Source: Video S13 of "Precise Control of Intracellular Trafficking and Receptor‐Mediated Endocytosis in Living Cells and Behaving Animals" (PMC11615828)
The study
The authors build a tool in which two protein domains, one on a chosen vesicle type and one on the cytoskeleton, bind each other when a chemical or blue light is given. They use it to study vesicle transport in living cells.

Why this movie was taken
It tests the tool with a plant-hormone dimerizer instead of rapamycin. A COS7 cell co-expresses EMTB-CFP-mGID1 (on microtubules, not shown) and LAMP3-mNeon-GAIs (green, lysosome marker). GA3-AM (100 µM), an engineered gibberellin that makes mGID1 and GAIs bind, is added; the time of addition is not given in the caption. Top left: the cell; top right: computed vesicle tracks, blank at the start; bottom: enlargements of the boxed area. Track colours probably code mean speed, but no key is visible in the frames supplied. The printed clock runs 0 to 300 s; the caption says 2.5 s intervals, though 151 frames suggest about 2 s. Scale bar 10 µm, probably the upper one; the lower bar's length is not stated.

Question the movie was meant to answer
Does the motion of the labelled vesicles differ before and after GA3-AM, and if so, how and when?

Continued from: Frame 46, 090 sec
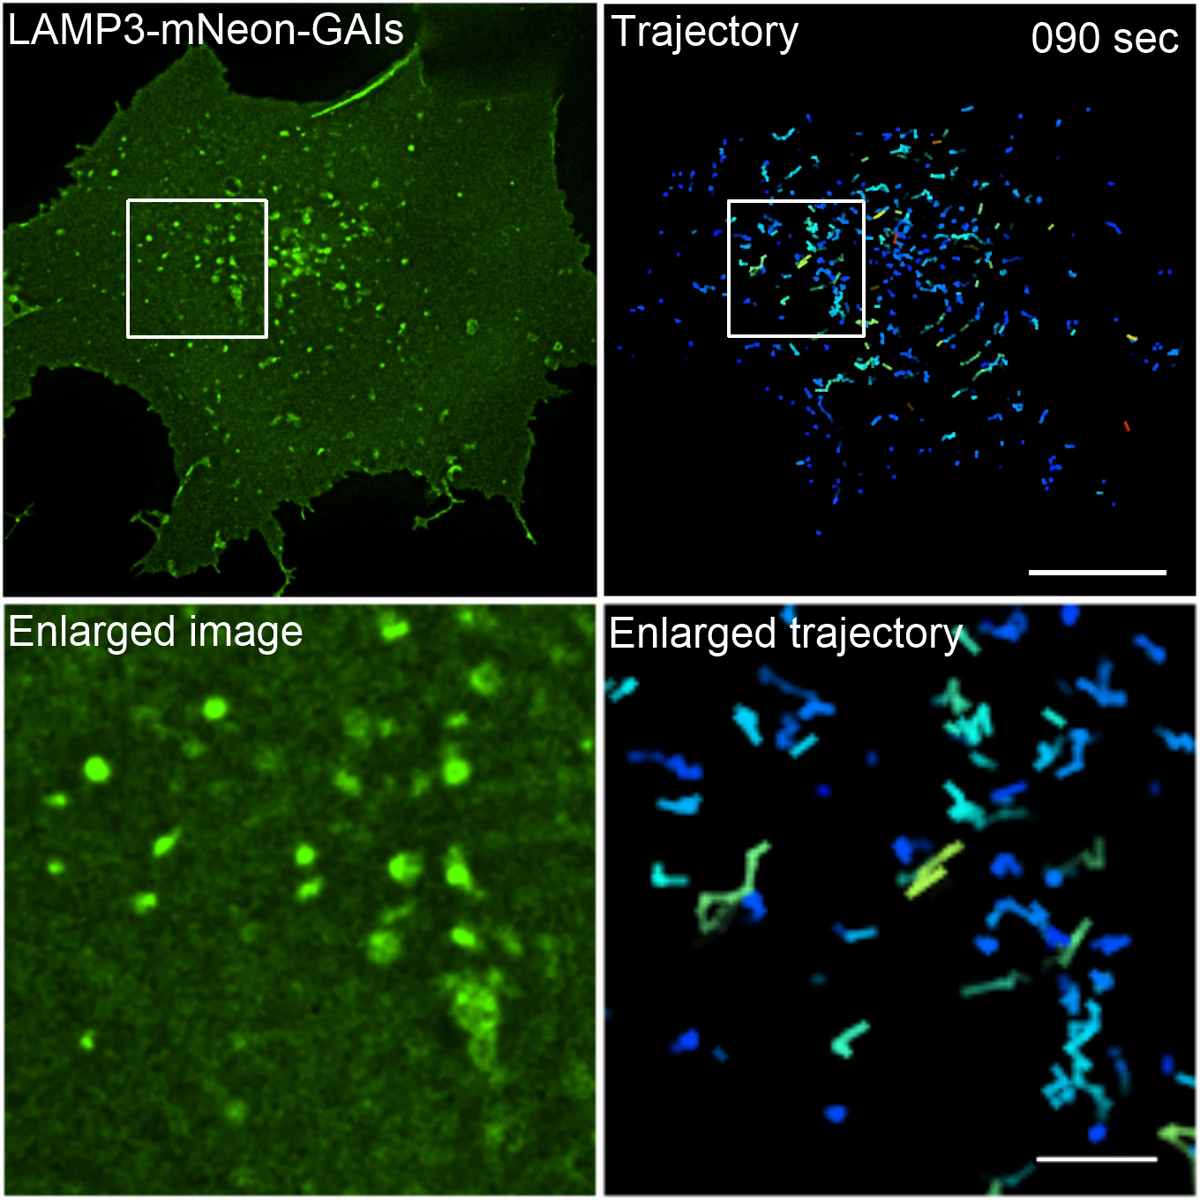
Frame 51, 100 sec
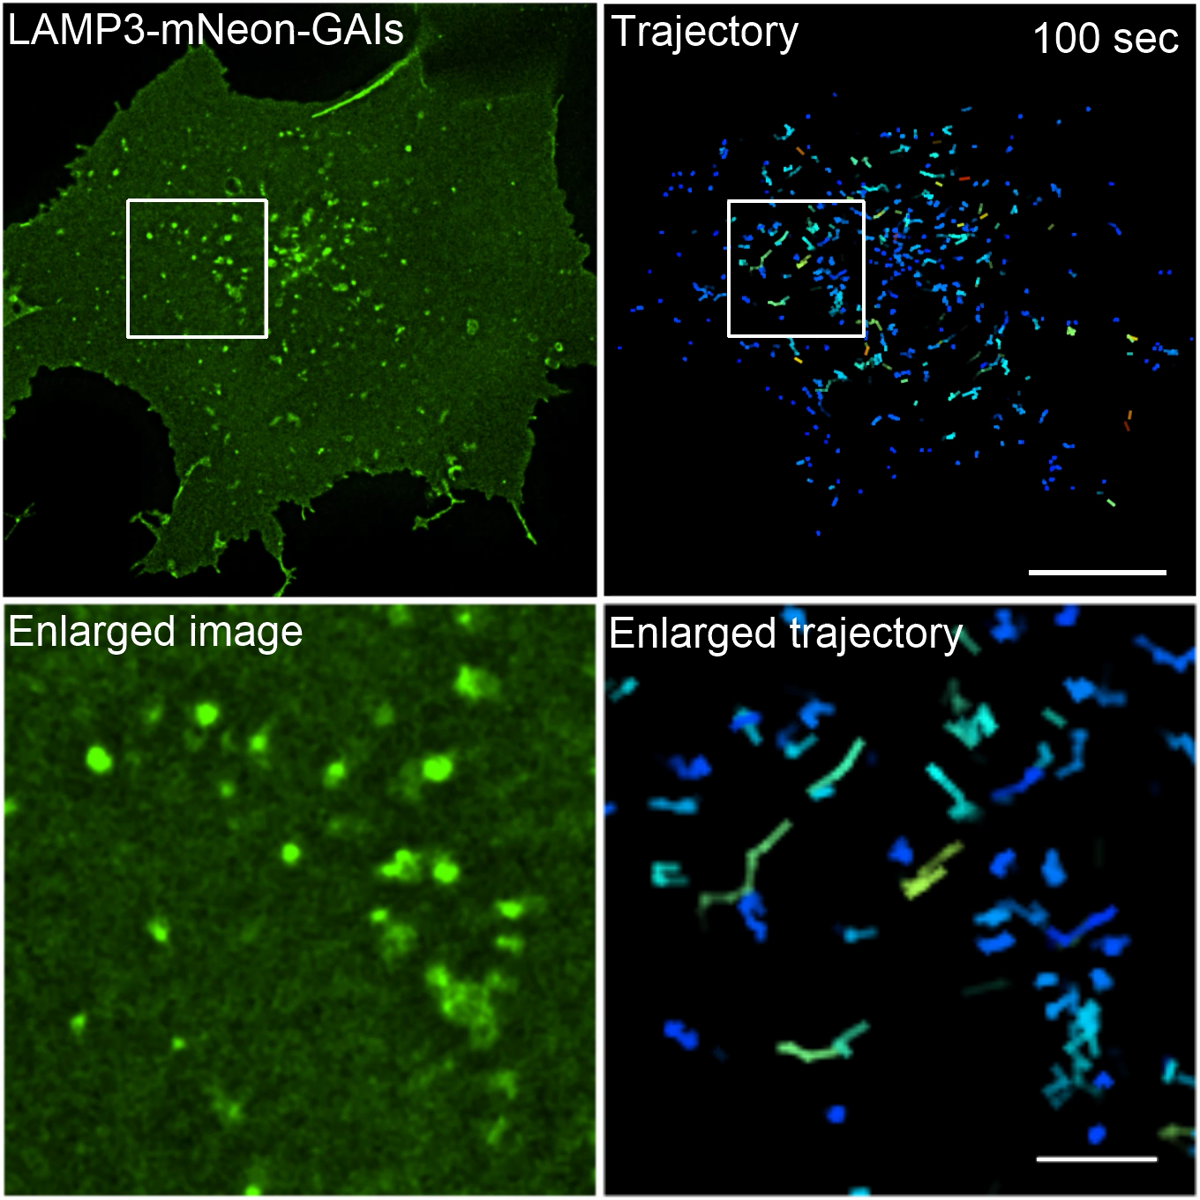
Motors are still giving some lysosomes processive runs while others stay confined, so there is no population-wide GAIs–mGID1 tether at 100 s. In the enlarged region, the tailed, leading member of the pair that had just parted travels about 2.3 µm obliquely inward over 10 s. It covers roughly 0.7 µm between 92 and 94 s, slows by 98 s and then speeds up again. A probable dynein run that recovers like this argues against a lasting anchor on that organelle.

One member of a close pair also leaves its neighbour after 96 s and covers about 1.4 µm inward in 4 s, reaching a dim-centred lysosome. Contact is visible; fusion is not established. Its former partner shifts only slightly, so the departure is selective rather than whole-cell drift.

The large organelle regains a partly ring-like outline with small bodies at its rim, so its earlier loss of outline was at least partly reversible. Across the cell, the faster tracks make up about as large a share as they did 10 s earlier.

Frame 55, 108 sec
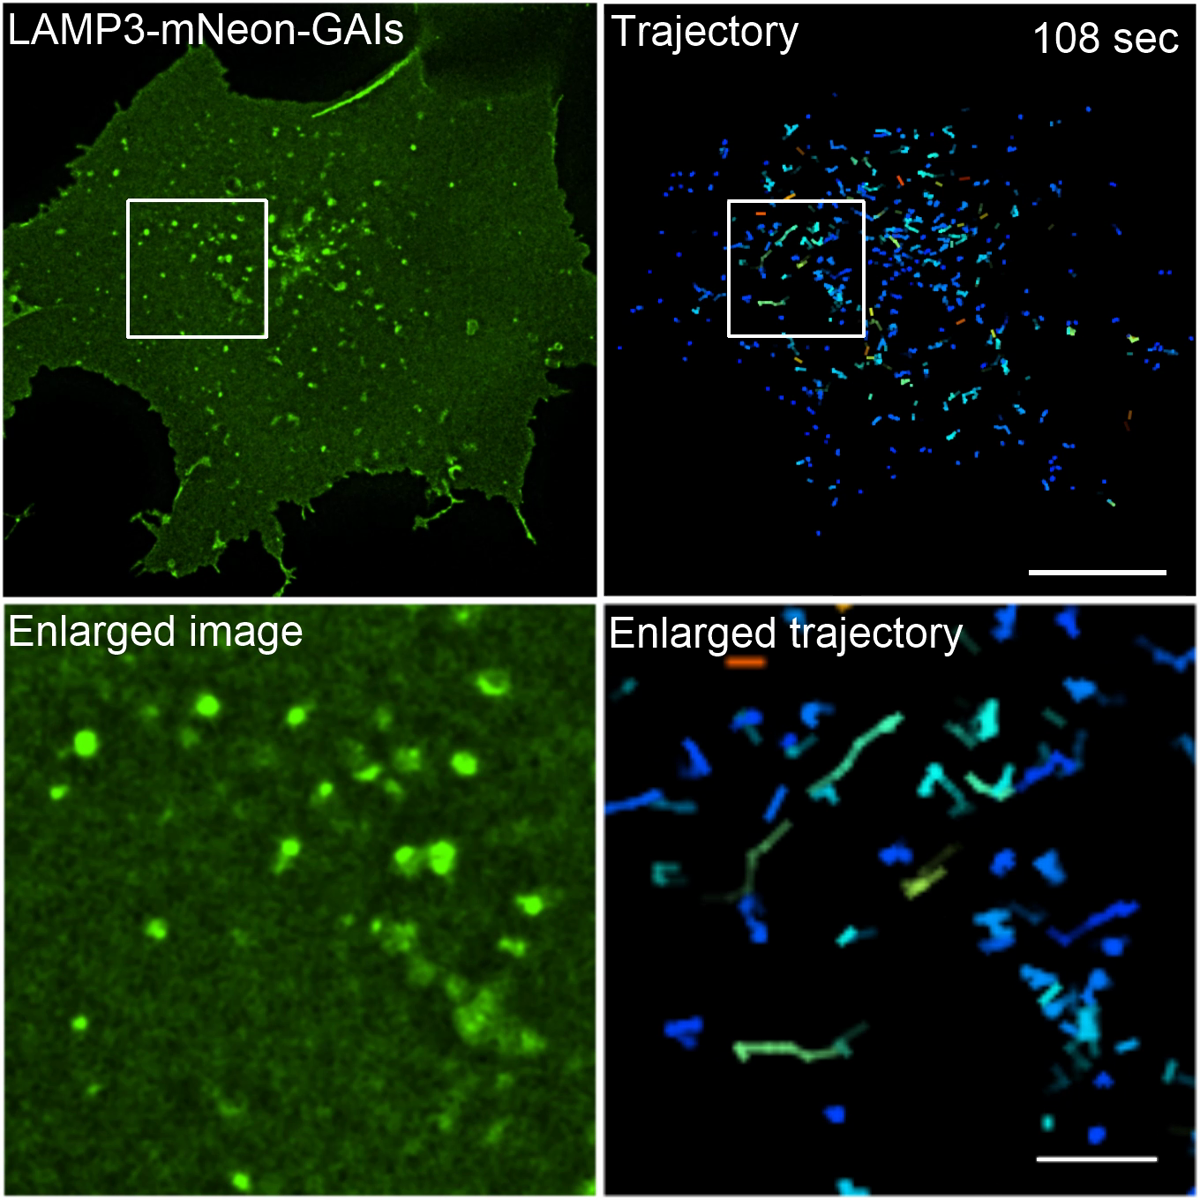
Motors are still running lysosomes in both directions and pulling contacts apart, so there is no population-wide GAIs–mGID1 tether at 108 s. In the enlarged region, the lysosome that had been travelling obliquely inward takes another step of about 0.6 µm by 102 s, then almost stops. Several micrometres away, a small, faint one continues about 0.7 µm outward by 104 s and then dims, probably slipping from focus. Opposite headings in the same stretch of cytoplasm probably reflect dynein and kinesin acting on different organelles.

A bright lysosome and its dim neighbour resolve into several bodies by 102 s. By 104 s a gap has opened, as the bright one shifts inward and the rest stay behind, then spread into smaller bodies. This fits fission or the loosening of an overlapping clump.

Two other bright lysosomes appear joined by a thin bridge at 104–106 s but remain distinct, favouring a contact or membrane tubule over full fusion. The large organelle drifts inward by about half a micrometre, its outline blurring again.

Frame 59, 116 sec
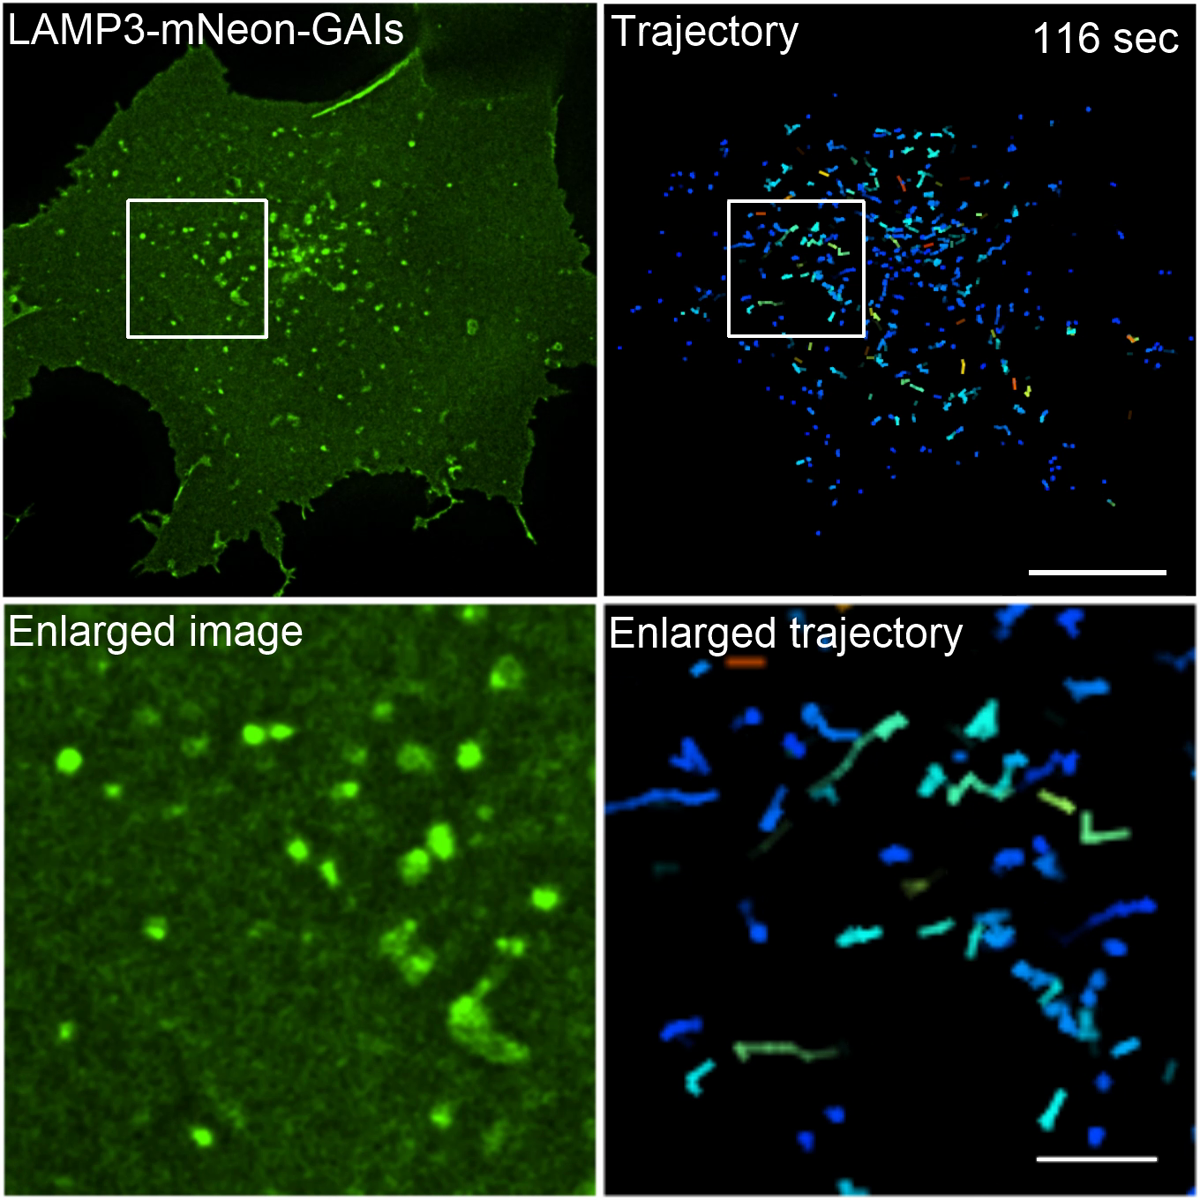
Motors are still moving lysosomes together and apart, so there is no sign of a population-wide GAIs–mGID1 tether at 116 s. In the enlarged region, two small lysosomes approach each other, touch at 110 s and look like a single rod over half a micrometre long at 112 s. By 114 s they are two again: one stays put while the other leaves at about 0.4 µm/s, across the inward–outward axis, toward a nearly stationary bright lysosome. The sequence fits brief docking or overlap ended by a motor pulling on one partner; fusion followed at once by fission is possible but less likely.

Two bright lysosomes approach each other, the outer one moving inward by about 0.8 µm and its neighbour slightly outward, until they touch at 116 s but stay distinct. The opposite headings rule out cell drift, and contact is not fusion.

The pair that seemed bridged pivots by 110 s, then hardly moves and remains two bodies. The large organelle now appears as a brighter body with a crescent-shaped tail and a thin projection, perhaps from clustering or membrane remodelling.

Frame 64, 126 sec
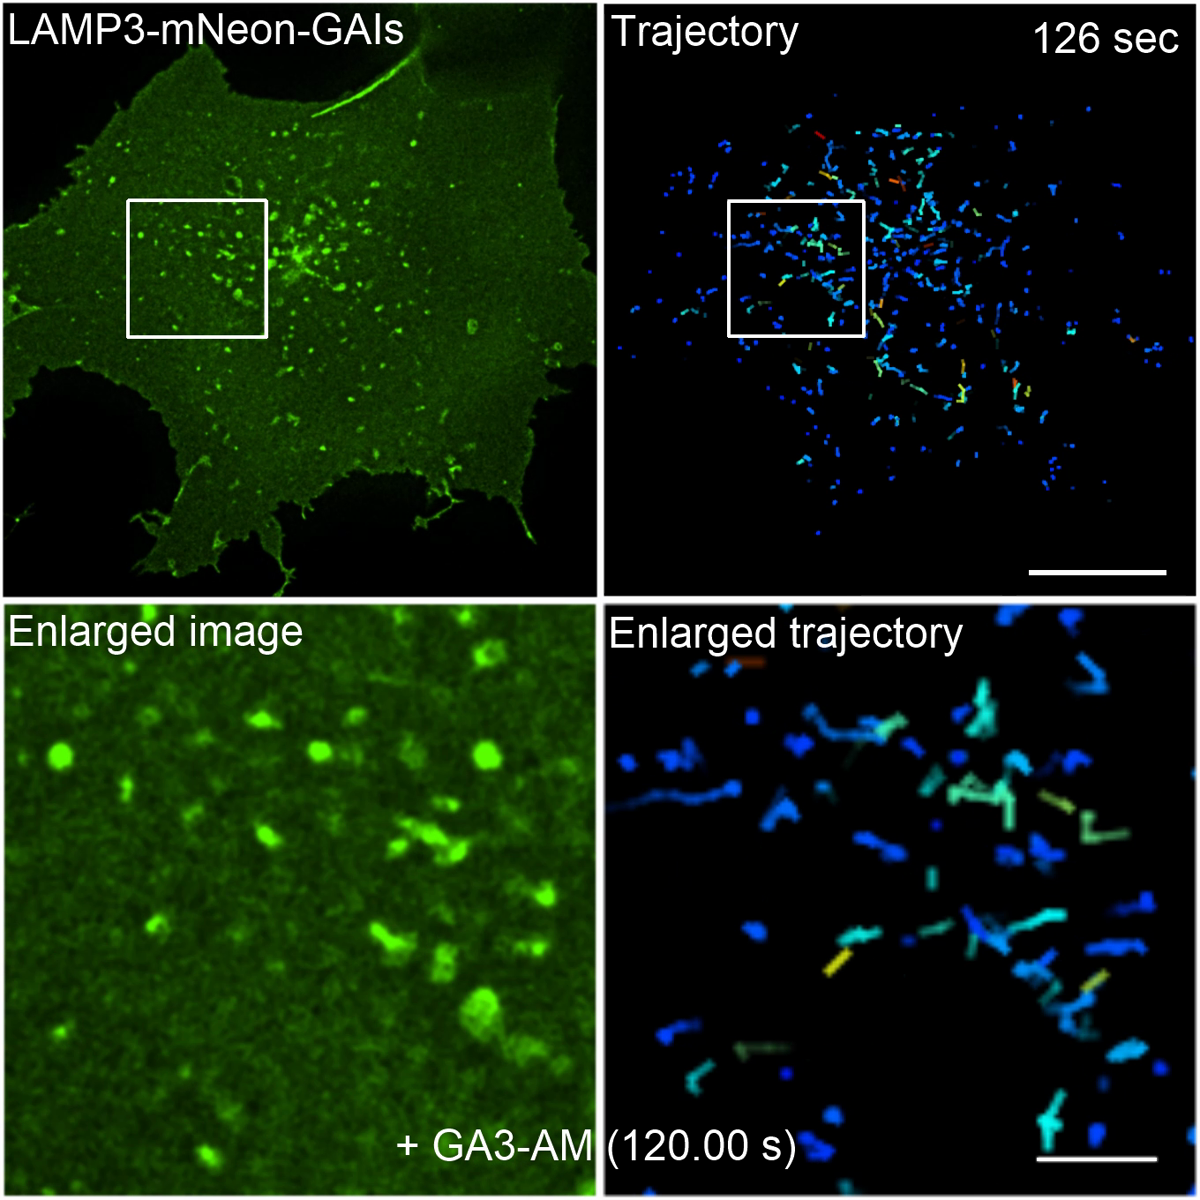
GA3-AM arrives at 120 s, according to the on-screen label, and motors keep moving lysosomes through the next 6 s, so no population-wide tether has formed yet. A lag is expected, since the ester must enter, be cleaved and bridge enough GAIs–mGID1 pairs to resist the motors; in another study, 5 µM GA3-AM took about 2.4 min to bring a cytosolic partner to mitochondria to 75% of its maximum [PMC8709788].

In the enlarged region, the two bright lysosomes that drew into contact crowd together by 120 s, then part from 122 s. A thin bridge stretches between them until 124 s and is gone by 126 s, when they stand about 1.1 µm apart, the inner one having moved most. This fits opposing pulls on a membrane tubule that breaks, although simple detachment is possible.

The lysosome that left its partner before addition advances about 0.7 µm between 118 and 120 s, then stays against a dim lysosome after 122 s; contact explains that stop as readily as tethering. Stalls of this kind were common before 120 s, so a single one says little.

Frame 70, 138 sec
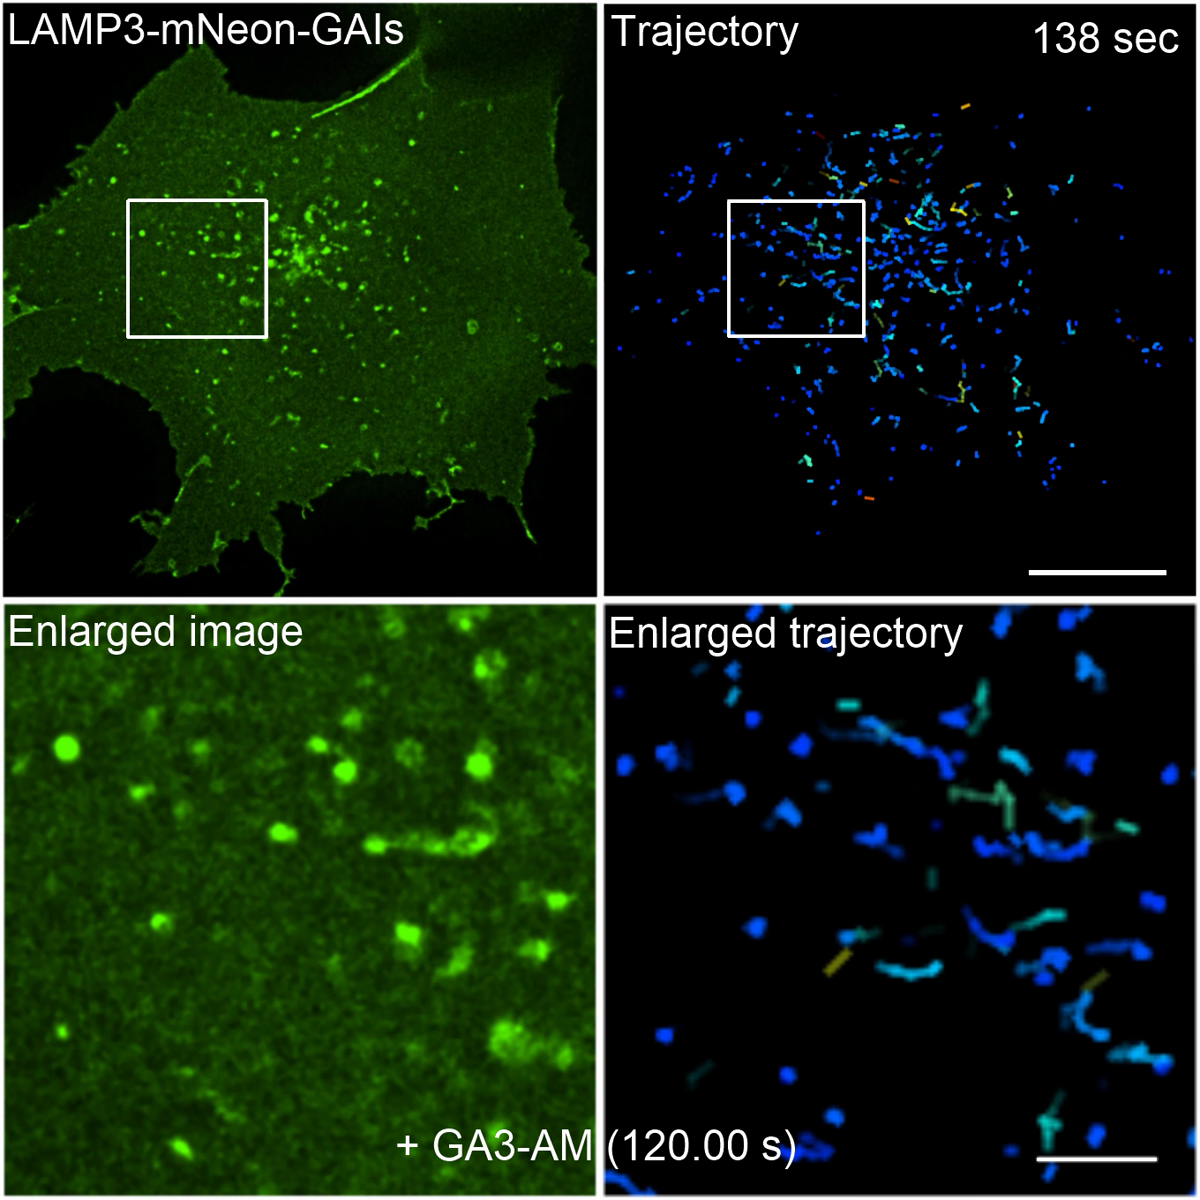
Lysosomes lose most of their mobility in this interval, which fits GAIs–mGID1 links forming within 10–20 s of GA3-AM. In the enlarged region, the average 2 s step of bright organelles falls from about 0.2–0.3 µm before addition to about 0.1 µm after 130 s, and neighbouring frames become more alike than at any time in the baseline. GA3-AM at 5 µM needed minutes to recruit a cytosolic protein to mitochondria in other work [PMC8709788]; the higher dose here, and a need for only a few links per lysosome, could make arrest faster.

An irregular cluster draws out into a continuous-looking beaded row by 132 s, nearly straight and about 2 µm long at 138 s, its outer tip creeping outward at only about 0.03 µm/s. Early links could be pressing these membranes along an unseen microtubule, although motors pulling out a tubule, or lysosomes queueing on one track, would look similar.

The hold is incomplete. A small lysosome moves about 0.6 µm inward by 130 s, then slows to a few hundredths of a micrometre per second beside a brighter neighbour. That neighbour and the large, dim-centred organelle still shift about 0.5–0.6 µm inward, and a few fresh fast tracks appear elsewhere in the cell.

